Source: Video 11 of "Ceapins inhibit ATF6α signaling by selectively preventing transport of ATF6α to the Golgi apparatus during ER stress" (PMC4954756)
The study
ATF6α is a membrane-bound transcription factor of the endoplasmic reticulum (ER) that takes part in the response to ER stress. The authors use Ceapins, small-molecule inhibitors of ATF6α signalling, to study how it is regulated in cultured human cells.

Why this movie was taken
It is the no-cycloheximide arm of a drug washout experiment comparing cells with and without a protein synthesis inhibitor. U2-OS cells stably expressing GFP-ATF6α (greyscale, the only channel) were pretreated for 3 h with ethanol, the vehicle for cycloheximide. Ceapin-A1 (10 µM) was added just after 0 min; about 16 min later cells were washed once with PBS and given medium without Ceapin. No ER stressor is mentioned. Single panel, spinning disk confocal, one frame per minute; the printed clock runs from -2 to 32 min. No scale bar is visible. Identification rests on the caption, file number and clock; the frames carry no treatment label.

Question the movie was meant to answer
Does the distribution of GFP-ATF6α in the cells change when the compound is added and when it is removed, and if so how and when?

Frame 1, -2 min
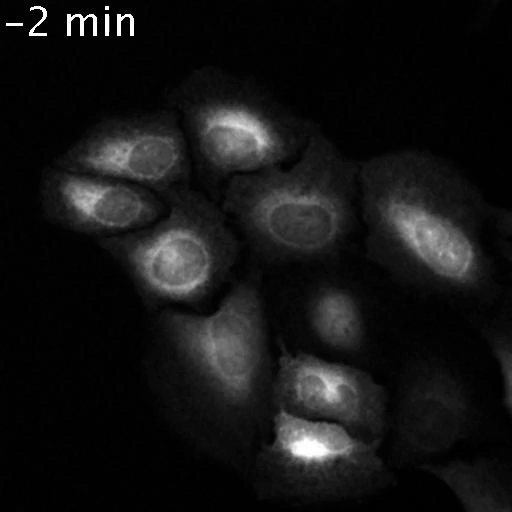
ATF6α sits in the ER membrane of these U2-OS cells, with its stress-sensing domain in the lumen and its transcription factor domain facing the cytosol. From other work, ER stress lets it leave in COPII vesicles for the Golgi, where the proteases S1P and S2P release the cytosolic part, which enters the nucleus and switches on genes for chaperones and other folding factors. Without stress, most of it stays in the ER (PMC4954757). Ceapins block this signalling, and the experiment asks whether Ceapin-A1 redistributes the protein and whether washout restores it, here with protein synthesis left running.

Before the drug, GFP-ATF6α has a resting, ER-like distribution: it outlines the nuclear envelope, which is continuous with the ER, and fills the dense perinuclear ER before thinning toward the cell edges. No scattered foci stand out in the cytoplasm; only one elongated cell has a few small bright points over its nucleus, perhaps local ER folds. Expression varies widely between cells, and one carries a very bright mass beside its nucleus, perhaps crowded ER or Golgi; without a Golgi marker I can't tell. Several nuclei contain diffuse signal, which could be a little cleaved fragment or out-of-focus ER above and below the nucleus. The even perinuclear network is the baseline against which any redistribution should be judged.

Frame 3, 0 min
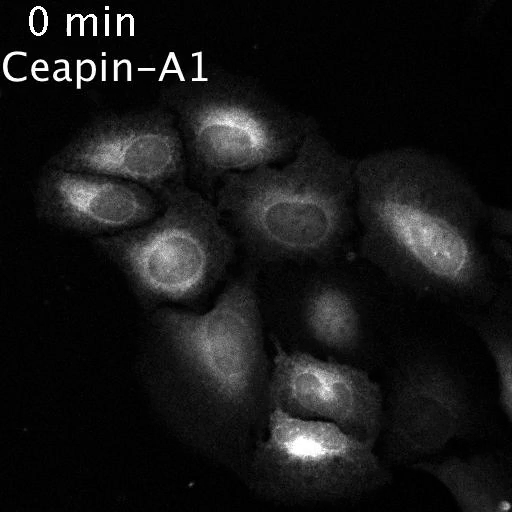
GFP-ATF6α is still in its resting distribution as Ceapin-A1 is introduced. The ER keeps its even perinuclear signal, the nuclear rims stay continuous, and the diffuse nuclear signal and the bright juxtanuclear mass in one cell persist. Ceapin goes in just after this time point, so these cells have had little or no exposure. A response would require the compound to cross the plasma membrane and act on the ATF6α pathway, so the lack of change says nothing yet about how fast it works.

The two minutes before addition show that the pattern is stable without the drug. The few small bright points over the elongated cell's nucleus have been there throughout, so they should not be counted as a Ceapin effect. They may be local ER folds or small GFP-ATF6α accumulations. The new specks lying outside the cells are not evidence of ATF6α clustering.

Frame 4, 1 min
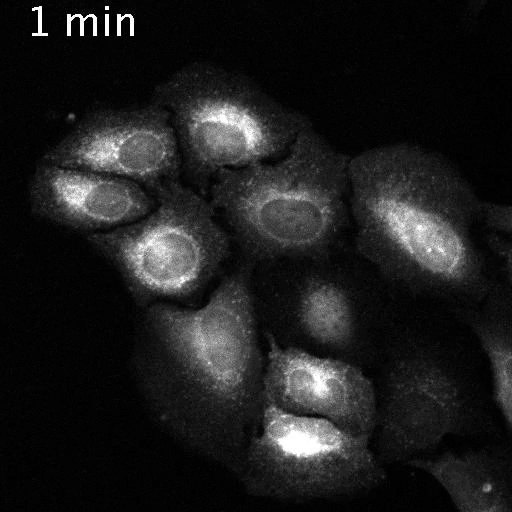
GFP-ATF6α begins gathering into small clusters within about a minute of Ceapin-A1 addition. The perinuclear ER has turned from smooth to grainy, and the nuclear rims of several cells, continuous and even a minute ago, now look beaded. Fine specks also dot the outer cytoplasm, even in the dim cells, so the change is not confined to strong expressers. The ER-like pattern still dominates, so most of the protein has probably not yet been collected.

This speed favours rearrangement of existing GFP-ATF6α, probably by diffusion within the ER membrane and capture at discrete sites, over new synthesis. Later work found that Ceapins tether ATF6α to the peroxisomal protein ABCD3 (PMC6588346), which would explain scattered capture points, though peroxisomes are not marked here. Whole cells, nuclei included, look about a third brighter than a minute ago, which points to focus or illumination; relative to the rest of each cell the nuclear signal does not rise, so nothing suggests cleavage. Handling also shifts the field, but cells given vehicle alone in the matching movie shift too and stay smooth, so a focus change alone is a poor explanation for the grain.

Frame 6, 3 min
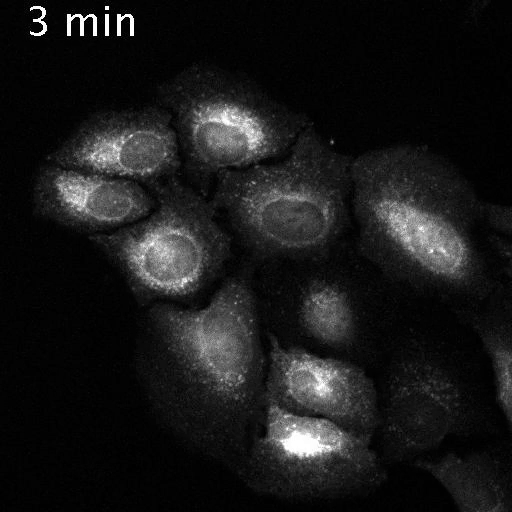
GFP-ATF6α is continuing to collect into discrete foci, so the grainy texture at 1 min was the start of a real response to Ceapin-A1. Over these two minutes the puncta stand out progressively more from the smooth ER between them, both beside the nuclei and in the outer cytoplasm. A growing share of the signal in foci fits existing ATF6α leaving the continuous ER pool and being captured locally. The weakest expressers show it too: a dim cell whose ER was barely visible now has a scatter of distinct puncta around its nucleus, which argues against crowding from overexpression.

Capture is incomplete, since the nuclear envelope still outlines most nuclei and the bright juxtanuclear mass persists. The puncta remain dispersed, with no new Golgi-like gathering, and nuclear signal does not rise, so nothing suggests trafficking and cleavage. The smooth ER also dims, but nuclei and whole cells dim by about the same 15%, so that fade is mostly focus or illumination and does not by itself measure depletion of the ER pool. It cannot explain foci becoming clearer across many cells.

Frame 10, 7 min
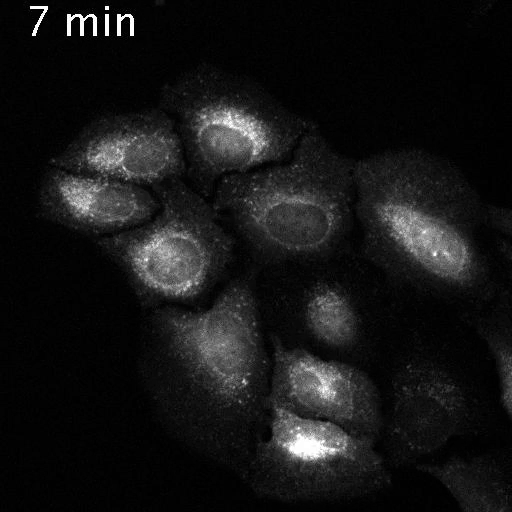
Ceapin-A1 is now holding GFP-ATF6α in foci that persist, and the fast phase of the response seems to be over. Between 3 and 7 min the puncta stay distinct from minute to minute, with only modest further change, so most of the visible redistribution happened in the first three minutes. Persistence through small shifts of the field makes a focus artefact less likely. In the large, moderately expressing cell, a few neighbouring puncta at one end of the nucleus become a brighter, tighter group, either by moving together or by capturing more protein. The cell with the bright juxtanuclear mass also shows discrete foci around it, so even a strong expresser responds.

The slowdown could mean that capture sites are filling, or that release now nearly balances capture. Nuclear rims and hazy perinuclear ER remain, so an uncaptured pool persists. Nuclear signal still does not rise, and the foci stay scattered, giving no sign of Golgi transport or cleavage.

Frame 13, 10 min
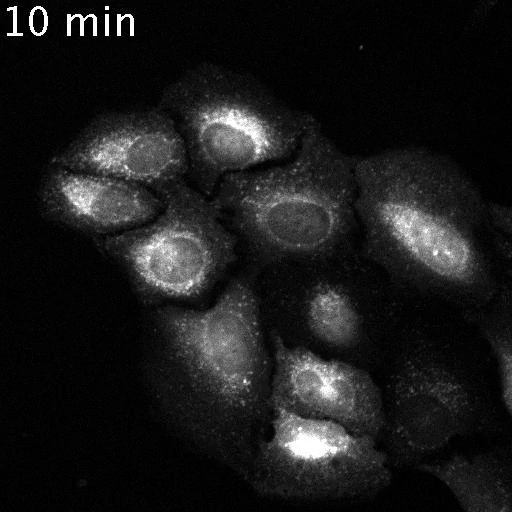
GFP-ATF6α has settled into a near-steady state under Ceapin-A1: the scattered foci persist, the ER-like pool between them remains, and neither clearly gains on the other. Puncta look brighter at 10 min, but nuclei, ER and foci brighten together across the field in the last minute while the contrast of foci against ER stays the same, even in the weakest expresser. Focus or illumination therefore explains it, and it should not be read as more capture, new synthesis or nuclear entry.

With the drug still present, a plateau fits either filled capture sites or capture balanced by release; only washout can show whether the captured protein can be released. The tight group beside the large cell's nucleus now reads as one bright focus that keeps its place and holds at about two and a half times the brightness of its surroundings, as it did at 7 min. It thus behaves as a persistent accumulation, perhaps several capture sites lying together, and not as mobile foci passing by chance. There is still no Golgi-like gathering.

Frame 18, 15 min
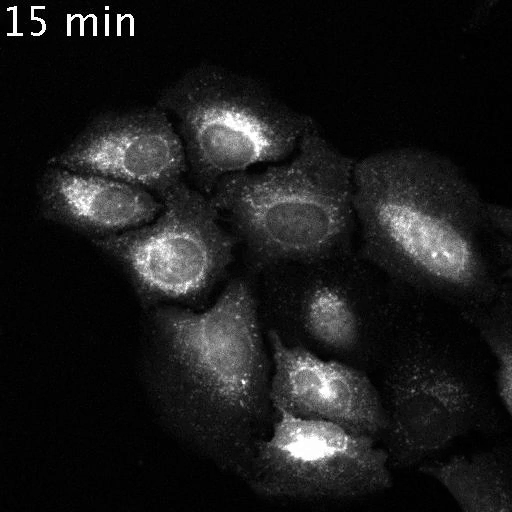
GFP-ATF6α remains at its plateau at 15 min, just before the planned washout. The foci persist from minute to minute around the nuclei and in the outer cytoplasm, including in the weakest expresser. Individual puncta shift or vary in sharpness, but their overall contrast with the ER-like pool shows no sustained rise or fall. Hazy perinuclear ER and nuclear rims, some dotted with puncta, also remain, so a substantial fraction still looks uncaptured.

Holding this balance with protein synthesis running suggests that new GFP-ATF6α adds too little over five minutes to change the pattern. The foci are probably maintained by continued Ceapin-dependent capture, but a plateau cannot reveal whether molecules exchange or stay locked in place. Nuclear signal does not rise and no new Golgi-like gathering forms, so there is still no sign of cleavage or export. This is the reference for washout: reversible capture should make the puncta fade as the smooth ER and nuclear rims recover.

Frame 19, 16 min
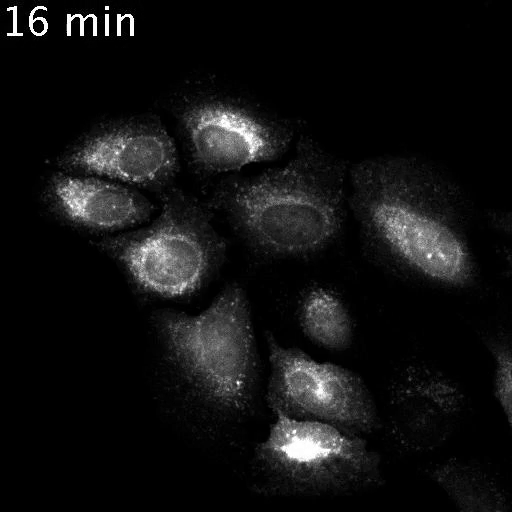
GFP-ATF6α is still held in its Ceapin-induced foci as the washout gets under way, so any release has yet to become visible. Puncta persist around the nuclei of the upper cells, in the weakest expresser and beside the elongated cell's nucleus, while nuclear rims and perinuclear ER show no recovery of the smooth resting pattern.

The cells shift together, and an even haze over and between them disappears within this minute. The same loss occurs in the matching vehicle movie, so it comes from handling the fluid, probably from drawing off the old medium. Thin outer cytoplasm and dim nuclei darken by about as much as bright cells do, so this should not be read as loss of ATF6α, and the crisper look of the foci should not be read as further capture.

If the drug is only now being removed, reversal would still require Ceapin to leave the cells and captured ATF6α to detach and spread back through the ER membrane. Persistence this early therefore cannot distinguish stable capture from capture that is about to reverse. There is still no nuclear rise or new Golgi-like gathering.

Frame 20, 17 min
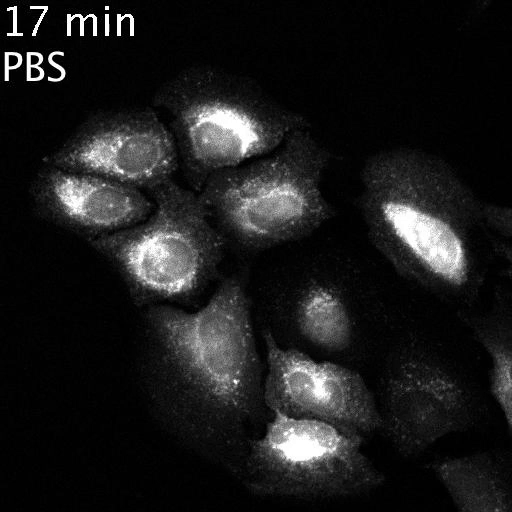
GFP-ATF6α shows no clear release from its foci as the cells are washed with PBS, but the wash disturbs the cells themselves. Puncta persist in the weakest expresser and beside the lower large cell's nucleus, as distinct as before washing. The perinuclear ER of the upper cells looks brighter and close to saturating the display, which can hide grain; it is not evidence that ATF6α has returned to the continuous pool.

The moderately expressing large cell and the elongated cell draw in, opening a wider gap between them, while GFP signal rises over their nuclei. The large cell's oval nucleus also becomes smaller in outline. Probably fluid forces, altered ions or a little water loss pulled the cells in, stacking ER above the nuclei or moving the focal plane. Cells in the matching vehicle movie keep their shape through the same wash, so this response is not inevitable. Such an uneven rise, limited to the two cells that shrink and arriving within a minute, is poor evidence for cleavage and nuclear entry.

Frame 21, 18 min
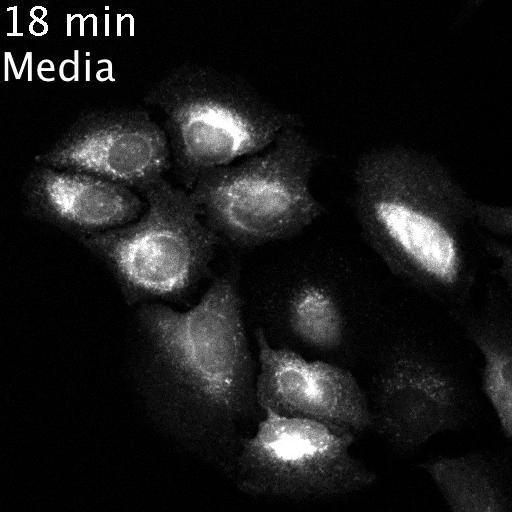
GFP-ATF6α may be starting to leave its foci as the cells enter Ceapin-free medium, although capture is far from undone. In the upper-left cell, the bright clumps along the nucleus soften while its nuclear rim becomes more continuous. The lower large cell's puncta are less prominent, and one side of its nuclear envelope shows as a finer line. Fading foci alongside recovering rims are what release into the continuous ER membrane should produce, so this modestly strengthens the hint seen during the wash.

Many foci remain, including the scatter in the weakest expresser, perhaps because residual Ceapin must still leave the cells or because detachment is slow. The medium change also shifts the cells, and a small focus change could blur puncta, so one minute is not decisive; continued loss of foci would be. Nuclear signal does not rise generally and no new Golgi-like gathering forms, so released ATF6α, if any, shows no sign of export or cleavage.

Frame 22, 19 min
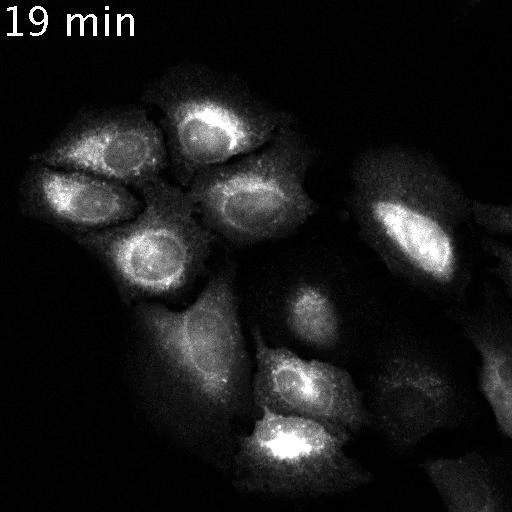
GFP-ATF6α is leaving its foci and returning to the continuous ER, extending the hint at 18 min. In the upper-left cell, the grainy ER beside the nucleus smooths, although a few bright foci stay next to the envelope. The large cell below loses most of the puncta at one end of its nucleus, all but its brightest focus, as its nuclear rim becomes a nearly complete outline. The weakest expresser's foci are fading too but can still be picked out. Simple defocus would blur rims and puncta together, so clearer rims alongside weaker puncta favour release.

Loss within about two minutes of the wash suggests that capture needs Ceapin to be continuously present, with ATF6α probably detaching as the drug leaves and spreading by diffusion within the ER membrane. New synthesis could add protein but would not by itself remove foci.

The moderately expressing large cell that drew in at the wash is relaxing: the bright signal over its nucleus clears and an oval rim reappears with the ER banked along one side. So quick a reversal fits ER that had been stacked over the nucleus, and not cleaved protein inside it. No new Golgi-like gathering forms, so the released protein seems to stay in the ER.

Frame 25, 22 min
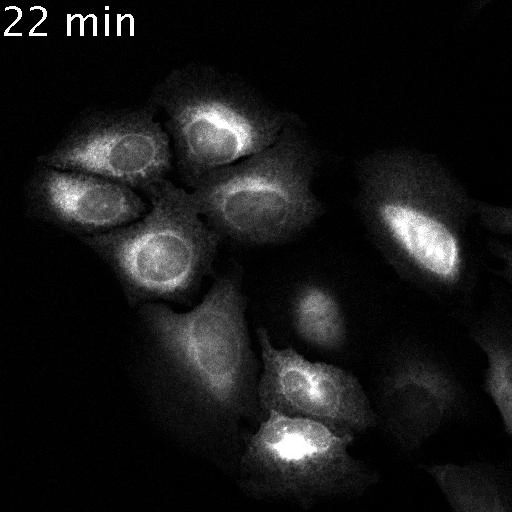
GFP-ATF6α has now largely left its foci and spread back through the continuous ER, so Ceapin-induced capture is reversible. Puncta fade progressively from 19 to 22 min, in ever smaller steps. The perinuclear ER of the upper cells becomes smooth and their nuclear envelopes form nearly unbroken outlines, while the weakest expresser's scattered foci dissolve into faint haze and the lower large cell's brightest focus disappears. Sharp rims in the upper cells argue against defocus there, although the lower large cell's rim softens too, so focus may contribute in that cell.

Release takes only a few minutes, close to the time the foci took to form. Capture was therefore probably dynamic, with ATF6α detaching as Ceapin left the cells and diffusing through the connected membrane. A few foci remain, notably beside the upper-left cell's nucleus and in the cell with the bright juxtanuclear mass. Among the cells disturbed by the wash, the moderately expressing one has cleared the signal over its nucleus, while the elongated one stays compact and bright. Nuclear signal shows no general rise and no new Golgi-like gathering appears, consistent with return to the unstressed ER-resident state.

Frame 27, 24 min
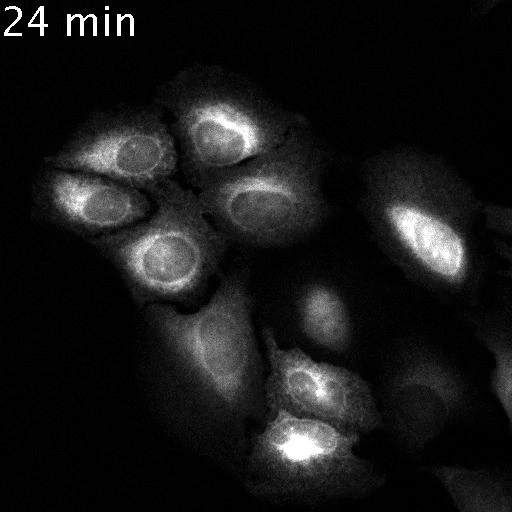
GFP-ATF6α is finishing its return to the continuous ER, and recovery is levelling off. In the upper-left cell, the foci that had lingered beside the nucleus at 22 min fade into fine ER texture by 24 min, and the neighbouring cell below shows a more complete nuclear rim. That rim sharpens while the foci weaken, which again favours release over defocus. Elsewhere the pattern barely changes: perinuclear ER stays smooth and the weakest expresser keeps only faint haze.

The late loss of these last foci suggests that sites differ in how quickly they let go, perhaps because they held more ATF6α or residual Ceapin left slowly. A few points over the nuclei persist, perhaps folds of the nuclear envelope rather than captured protein. Overall brightness does not visibly climb, so recovery probably reuses existing ATF6α, although only the cycloheximide arm can exclude a contribution from new synthesis. There is still no general nuclear rise or new Golgi-like gathering, so regaining the ER distribution has not visibly led to activation.

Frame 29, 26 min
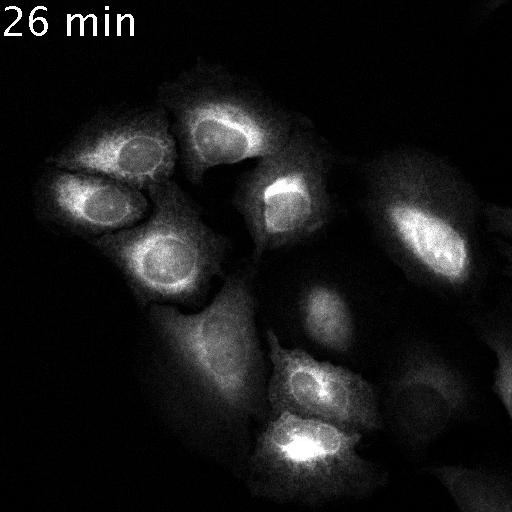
The cells keep GFP-ATF6α spread through the continuous ER, with no regrowth of foci, but one moderately expressing cell abruptly retracts, the same cell that drew in and relaxed around the wash. Within the last minute its side facing the upper group pulls in, opening a wide gap, and its broad oval nucleus becomes square-sided and about a third narrower. The cell probably lost adhesions along that side and recoiled under actomyosin tension. The thin process trailing from its lower edge fits a remaining attachment, though neither adhesions nor actin are labelled.

Recoil packs the perinuclear ER into a dense, bright cap against the nucleus, so this brightening most likely reflects crowded membrane, not renewed Ceapin capture, Golgi delivery or new synthesis. The accompanying rise over the nucleus probably comes from thicker ER above and below it; the similar rise in this cell at the wash cleared within about two minutes, and cleavage is a poor explanation for a change arriving together with collapse in a single cell. Its earlier contraction suggests that the wash left its adhesions weakened, and light stress may have contributed. Its neighbours keep their shape and smooth ER signal, so this is not a general consequence of washout.

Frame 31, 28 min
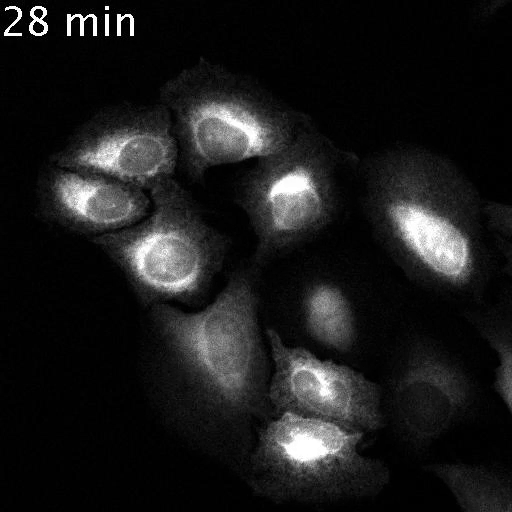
The cells keep GFP-ATF6α in the continuous ER about ten minutes after washout: perinuclear networks stay smooth, nuclear envelopes remain outlined, and no scattered foci regrow. The resting-like pattern therefore looks stable rather than a passing stage of release, as expected if capture needs Ceapin to be present.

The retracted cell does not collapse further. After its abrupt recoil, its nucleus and dense ER cap shift slowly away from the gap and tilt slightly, while a pointed edge becomes visible on the opposite side. It is probably settling toward its remaining attachments, perhaps with some new spreading there. Its ER cap stays compact, which supports crowded membrane rather than renewed capture.

ER, nuclei and thin cytoplasm brighten together across the field in the last minute, so focus or illumination is likelier than new synthesis or cleavage. No nucleus gains signal relative to its surrounding ER, and no new Golgi-like gathering forms.

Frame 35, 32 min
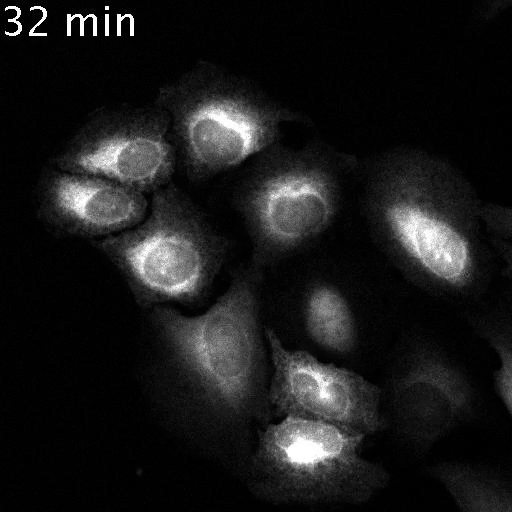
The retracted cell is spreading again, while GFP-ATF6α stays in the continuous ER in all the cells. From 28 to 32 min its square-sided nucleus broadens and rounds, most quickly over the first three minutes, and thin cytoplasm advances into the gap it had left. Renewed protrusion and adhesion are probably relaxing the tension that compressed it, so my idea that it was merely settling toward its remaining attachments was incomplete. A small new gap opens beside the upper neighbour, perhaps as cell contacts rearrange.

The dense ER cap loosens into a perinuclear network with a continuous nuclear rim, and the signal over the nucleus drops as the cell flattens. This reversal supports crowded, stacked ER over cleavage or renewed capture, and argues against lasting damage.

About 14 minutes after washout, no foci have regrown, and there is no general nuclear rise or new Golgi-like gathering. Ceapin-induced clustering is thus rapid, reversible and not visibly followed by activation. Whether recovery needs new protein is left to the cycloheximide arm.

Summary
ATF6α is an ER membrane protein that must reach the Golgi and be cleaved there before it can act in the nucleus. In these unstressed U2-OS cells, GFP-ATF6α starts out smoothly spread through the perinuclear ER and nuclear envelope (-2 to 0 min). After Ceapin-A1 is added, the ER turns grainy by about 1 min and distinct foci form by 3 min, even in the weakest expresser. The foci then hold a rough plateau until the wash (labelled PBS at 17 min), while an ER-like pool remains. Such speed suggests that existing protein diffuses in the membrane and is captured locally; later work names peroxisomal ABCD3 as the tether (PMC6588346), but peroxisomes are unmarked here. After washout, foci begin to soften at 18-19 min, have mostly gone by 22 min, and the last prominent ones fade by 24 min as smooth ER and nuclear rims recover. No foci regrow by 32 min, and nothing indicates Golgi delivery or cleavage. Two cells draw in at the wash; one of them relaxes within about two minutes, then retracts abruptly at 26 min and respreads.

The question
Yes: GFP-ATF6α moves from a continuous ER pattern into scattered foci within 1-3 min of Ceapin addition, and returns within about 5 min of washout. The movie answers this clearly for timing and reversibility. The smooth baseline at -1 and 0 min, puncta at 7 and 17 min, and restored ER at 22 and 32 min show it best; nuclear rims sharpening while foci fade argue against defocus. The matching vehicle movie shows no foci through the same addition and wash, so handling alone does not cause them. It answers only partly how this happens. The speed favours rearrangement of existing protein, but molecules are not tracked and the capture sites are unlabelled. Synthesis is running here; in the paired cycloheximide movie the foci also form and the smooth ER returns about 7 min after the PBS label, so recovery does not appear to need new protein, in line with later work (PMC6588346).

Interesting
1. Sites may release ATF6α at different rates: foci beside the upper-left cell's nucleus outlast most others, to 22-24 min. They may hold more protein or lose Ceapin later. Against simple loading, the brightest focus, in the lower large cell, is gone by 21 min. Confidence is moderate, because focus varies. Tracking foci in z-stacks with a peroxisome marker, plus photobleaching during the plateau, would test site identity and exchange.

2. Capture looks incomplete: rims and hazy ER persist at the 7-17 min plateau. Sites could be saturated, or capture balanced by release. I am fairly confident of a residual pool, less so of its cause. Varying dose, GFP-ATF6α level and ABCD3 level would separate these explanations.

3. Cell shape alters the apparent nuclear signal. At the wash both contracting cells brighten over their nuclei: the moderately expressing one clears by 19-20 min and brightens again on retracting at 26 min, while the elongated one stays bright and dims only modestly by 32 min. Stacked ER is likely, and in the same paper's ER-stressor movie a compact Golgi-like gathering is clear by 23-38 min and nuclear signal builds only later, so a rise within one minute is an unlikely route. Equally, 14 min after washout may be too short to see activation. Z-stacks with ER and nuclear markers, and an S1P inhibitor, would test it.

